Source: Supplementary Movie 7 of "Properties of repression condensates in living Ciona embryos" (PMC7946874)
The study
The authors electroporate fertilised eggs of the sea squirt Ciona intestinalis (type A, also called C. robusta) with plasmids encoding fluorescent fusion proteins. A Sox1/2/3 enhancer drives expression in ectodermal cells from about the 110-cell stage. They film how the DNA-binding repressor Hes.a is distributed and behaves inside nuclei, and compare it with a mutant that cannot bind DNA.

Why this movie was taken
It is a close-up of wild-type Hes.a tagged with the fluorescent protein mNeonGreen (Hes.a::mNg), shown in greyscale; brighter means more tagged protein. The bright spots are Hes.a puncta. No drug is mentioned for this movie; companion movies show wild-type Hes.a after latrunculin A (which disrupts actin) and the DNA-binding mutant. Each frame is a maximum intensity confocal projection, so spots at different depths can appear to overlap. Single panel, 20 frames; no clock or scale bar is visible in the frames supplied, and the frame interval is not stated.

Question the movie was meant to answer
How do neighbouring wild-type Hes.a puncta behave relative to one another over time?

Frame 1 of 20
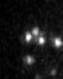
Hes.a is a bHLH repressor that, like other Hes-family proteins, is expected to bind DNA as a dimer and recruit co-repressors such as Groucho to silence its target genes. In these ectodermal nuclei, the tagged Hes.a is concentrated in discrete puncta. The nucleoplasm around them looks almost dark at this display setting, but it need not be empty: in this study's photobleaching movie of the same protein, a diffuse nucleoplasmic pool surrounds the puncta. Such hubs probably form where clustered binding sites on chromatin hold many Hes.a molecules and protein-protein contacts recruit more. If so, each punctum should be tethered to a locus and jostle with it, yet it might also merge with a neighbour as a liquid-like condensate would. The movie tests this by asking whether adjacent puncta stay apart, touch, fuse or split.

At the start, three puncta sit close together but remain separate. The one between the other two is dimmer at its peak but broader, so it holds nearly as much Hes.a in total, less tightly packed or slightly out of focus. Weak signal lies between them, which could be Hes.a shared across the gap or merely blur. A fourth strong punctum stands apart from this trio, and dimmer ones lie farther off. One of these has a bright core flanked by fainter shoulders, so it may be several unresolved puncta, or puncta at different depths overlapped by the projection. One frame cannot yet show fusion or exchange.

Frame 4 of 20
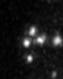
The Hes.a puncta are shifting relative to one another without any lasting fusion. In the trio, one outer punctum moves away from the middle one, widening that gap by about half, and toward the dim punctum beyond the group, while its distance from the other outer punctum hardly changes. The middle and other outer puncta close up slightly until weak signal bridges them, then a dark gap reopens, wider than at the start. Such a touch-and-part encounter is what hubs held in place, by chromatin or by a surrounding nuclear meshwork, would do, since a freely moving liquid droplet would be expected to round up into one; an overlap of depths could look the same. The puncta take different paths, so simple drift of the whole nucleus cannot explain the motion; local chromatin movement probably does.

The middle punctum now peaks about as brightly as its neighbours, though its total signal has barely risen, so Hes.a mainly became more compact or came into better focus there. The punctum it approached has gained a side lobe, where faint signal lay before, perhaps a small hub docking. The formerly diffuse punctum also looks compact with no more total signal than before, through condensation, or rotation or refocusing of a cluster.

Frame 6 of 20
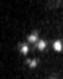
The Hes.a puncta now travel largely together, all shifting the same way over these two frames, so the nucleus or a broad chromatin domain is probably moving or turning. Smaller relative motions ride on top, as expected of hubs anchored at separate loci: two puncta of the original trio draw apart, while the third keeps roughly its spacing from both. None has fused.

Within puncta, Hes.a rearranges faster. The lobed punctum first becomes dim and diffuse, with weak signal reaching toward its neighbour, then returns as one compact body without its lobe. The small hub may have been absorbed, but it could equally have dispersed or slipped behind the main body. The once-diffuse punctum beyond the trio dims and broadens again, then resolves into a main spot and a smaller companion. Lasting condensation, suggested earlier, now looks unlikely; a loose cluster of sub-hubs opening and closing, or rotating, fits better. Meanwhile the isolated punctum brightens, through Hes.a gain, compaction or better focus.

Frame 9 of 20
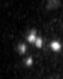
Two neighbouring Hes.a puncta of the trio repeatedly come into contact but keep their identities, apparently the same pair that touched and parted earlier. They close up, back off slightly while a weak bridge still joins them, then press together again, and two distinct peaks remain. Repeated contact without rounding into one body favours hubs held apart, probably at separate chromatin sites, although overlap at different depths could mimic touching.

Their brightness then seesaws. First the one farther from the isolated punctum brightens sharply while its partner hardly changes; next it turns diffuse as the partner brightens; then this largely switches back. Hes.a could be passing between them, but so fast a seesaw could equally come from the pair tilting through the focal depth, and the first step shows no matching loss in the partner.

The third trio member weakens and spreads into a faint shoulder, while the isolated punctum stays strong, so bleaching alone is an unlikely cause. Beyond the trio, the small companion fades and one compact spot remains, which again leaves absorption, dispersal or rotation possible.

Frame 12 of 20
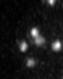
The Hes.a puncta spread apart without fusing, and the touching pair still shows two separate bodies. Its members part, leaving only a weak bridge, then draw back to about their starting spacing and end joined by faint signal. The gap between the third trio member and the middle punctum widens again, reaching about twice its spacing at the start of the movie, while the spot beyond the trio also draws off. The pair's other member moves away from the isolated punctum as well, so the group opens in several directions; probably chromatin is shifting or the nucleus is turning.

Hes.a brightness again seesaws within the pair: one member turns diffuse as its partner becomes compact and bright, then the roles reverse, ending with the partner dim and broad. The third member's weakening proves temporary, as it sharpens while the spot beyond the trio dims and briefly regains a side companion. Such opposite changes rule out bleaching alone, but not local exchange or tilting through depth.

A diffuse patch far from the trio steadily becomes a compact, bright punctum, either assembling Hes.a or moving into focus.

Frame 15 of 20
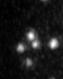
The local Hes.a puncta draw back together after their earlier spread, yet the touching pair keeps two distinct bodies. The pair first edges apart, closes up, then loosens slightly, as the third trio member ends nearer both. The punctum far from the trio slips largely out of view. This is probably chromatin relaxing locally while the nucleus moves or turns, since the last step shifts most puncta in one direction but by unequal amounts.

Within the pair, the broad, dim member shows uneven internal signal, then quickly becomes compact and bright before fading a little. Its partner stays bright throughout, briefly growing a lobe. That weakens the earlier idea that Hes.a passes back and forth between them: during the main rise, one gains without the other visibly losing. Compaction of a loose sub-hub cluster, rotation into a tighter projection or recruitment from nucleoplasm would all fit. The spot beyond the trio stays weak, its small side lobe appearing and vanishing again.

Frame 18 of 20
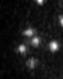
The two Hes.a puncta of the touching pair make their closest contact yet, then separate again. They press together with only a narrow notch between two peaks, and within two frames stand slightly farther apart than before, with a darker gap between them. In this study's latrunculin movie, two wild-type Hes.a puncta that press together become one body in the next frame and do not part again. The contrast favours hubs held back by chromatin and an actin-dependent restraint over freely coalescing droplets, although overlap in depth could still mimic contact.

After contact, one member dims and stretches while its partner stays bright; then the partner flattens and dims without a matching gain in the first. Both end weaker, further weakening the idea of simple Hes.a exchange between them. The isolated punctum, steady in some earlier intervals, now develops a shoulder, spreads toward the pair and becomes compact and bright again, so it too may be a deformable sub-hub cluster or be turning through focus. The spot beyond the trio sharpens, then breaks into a streak with faint side lobes. Other puncta enter at the edges while one leaves, consistent with continuing chromatin or nuclear motion.

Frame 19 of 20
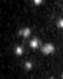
The isolated Hes.a punctum opens from one bright, compact body into a broad, dimmer patch with two poorly separated lobes, extending toward the touching pair. A lower peak spread over a larger area suggests redistribution more than loss, probably because linked sub-hubs loosen or rotate side-on. Its neighbours stay compact, so movement of the whole nucleus during the scan is unlikely to have smeared it. This strengthens the sub-hub view, though a second punctum overlapping in depth remains possible.

The touching pair separates further, again without fusion. One member resolves into a main body with a fainter companion, while its partner becomes compact and bright. The third trio member also brightens, and the streak beyond it gathers back into one spot, so that break-up was transient. Most puncta shift in a broadly shared direction but by unequal amounts, consistent with nuclear or broad chromatin motion plus local movement at separate tethered sites.

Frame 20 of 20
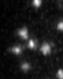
The Hes.a puncta end the movie as separate bodies. The touching pair keeps about the same spacing and a clear gap, although one member now points a small lobe toward its partner. That member and its faint companion have drawn into one wedge-shaped body, through sub-hubs closing up or turning in depth. Its partner stays bright but narrows, while the third trio member and the spot beyond it dim and broaden.

The isolated punctum stays broad and dim, now notched, with a faint fragment beside it, so its opening outlasts one frame and still fits a loose sub-hub cluster. The local group shifts together by similar amounts. Puncta entering at the edges are only partly in view, so whether they follow the same path cannot be judged; nuclear drift or rotation could both explain this last step.

Over the whole movie, the main neighbours touch and part without lasting fusion, so something holds these hubs apart. Companion movies suggest what: Hes.a that cannot bind DNA fuses, and so does wild-type Hes.a when latrunculin disrupts actin. Chromatin binding and an actin-dependent restraint probably act together. Smaller sub-hubs may still merge, which projection cannot settle.

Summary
Hes.a is a DNA-binding repressor. In these ectodermal nuclei it gathers into discrete puncta, probably hubs that form where Hes.a binds chromatin and recruits more Hes.a; the nucleoplasm looks dark here, but a companion movie shows that it carries a diffuse pool. No clock or frame interval is given, so times are frame numbers. At frame 1, three neighbouring puncta lie beside an isolated one and a dimmer spot. By frame 4, two of the trio have come together and parted, while the third moves away from the middle one. The pair closes up again at frames 7, 9, 12 and 14, and presses closest at frame 16, with only a notch between two peaks, before separating by frame 18. At frame 20 it is about a third farther apart than at the start. Puncta meanwhile brighten, dim, grow lobes and recompact within a frame or two, and the isolated one opens into a broad patch at frames 19–20. Shared shifts suggest that the nucleus or a large chromatin domain moves; unequal steps suggest additional local chromatin motion.

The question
Neighbouring wild-type Hes.a puncta approach, touch and separate without lasting fusion: the five main puncta of frame 1 are still five at frame 20. The pair is joined but two-bodied at frames 12 and 16, and is separated by a gap at frames 18 and 20. The companion movies show what fusion looks like. With latrunculin A, two wild-type puncta that touch at frame 6 are one body at frame 7, nearly round by frame 9, and never part. Two puncta of the DNA-binding mutant touch at frame 6 and are one round body by frame 15–16. Since wild-type Hes.a can fuse once actin is disrupted, tethering to chromatin cannot be the whole explanation; DNA binding and an actin-dependent restraint both appear to be needed. This fits work on other nuclear bodies: in simulations the chromatin network slows the merging of nucleoli [PMC8613291], and in frog oocyte nuclei actin disruption lets liquid-like bodies sediment and coalesce [PMC4649616]. Limits remain: projection could make puncta at different depths appear to touch, small lobes may merge unseen, one pair is shown per condition, and contact times cannot be given.

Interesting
First, Hes.a puncta may be clusters of sub-hubs. The isolated punctum is compact at frame 18 but broad and notched at frame 20, with no clear loss of total signal. Confidence is moderate, because rotation or overlap could do this. Fast volumetric super-resolution imaging would test it.

Second, brightness within the touching pair tends to seesaw, as direct exchange would produce, but the isolated punctum and the distant spot beyond the trio change oppositely at least as strongly without ever touching. Tilting through focus or compaction is therefore at least as likely as a hand-over. Exchange with the nucleoplasm is real: in the photobleaching movie, bleached Hes.a puncta regain much of their signal within about a minute while the unbleached nucleoplasm dims. Whether it drives these flickers is uncertain, and the brightest cores here are clipped. Summed intensity in full stacks, plus photobleaching of one member of a pair, would separate these.

Third, the main puncta persist without one visibly growing at the others' expense, while the third trio member roughly doubles its distance from the middle one by frame 12 and stays away. Hes.a molecules can thus turn over while each hub keeps its place. Binding sites and a nuclear meshwork may limit coarsening while chromatin allows movement. Confidence is moderate for persistence, low for the cause. Labelling a Hes.a target locus and tracking it with the puncta in three dimensions, with and without latrunculin, would test this.

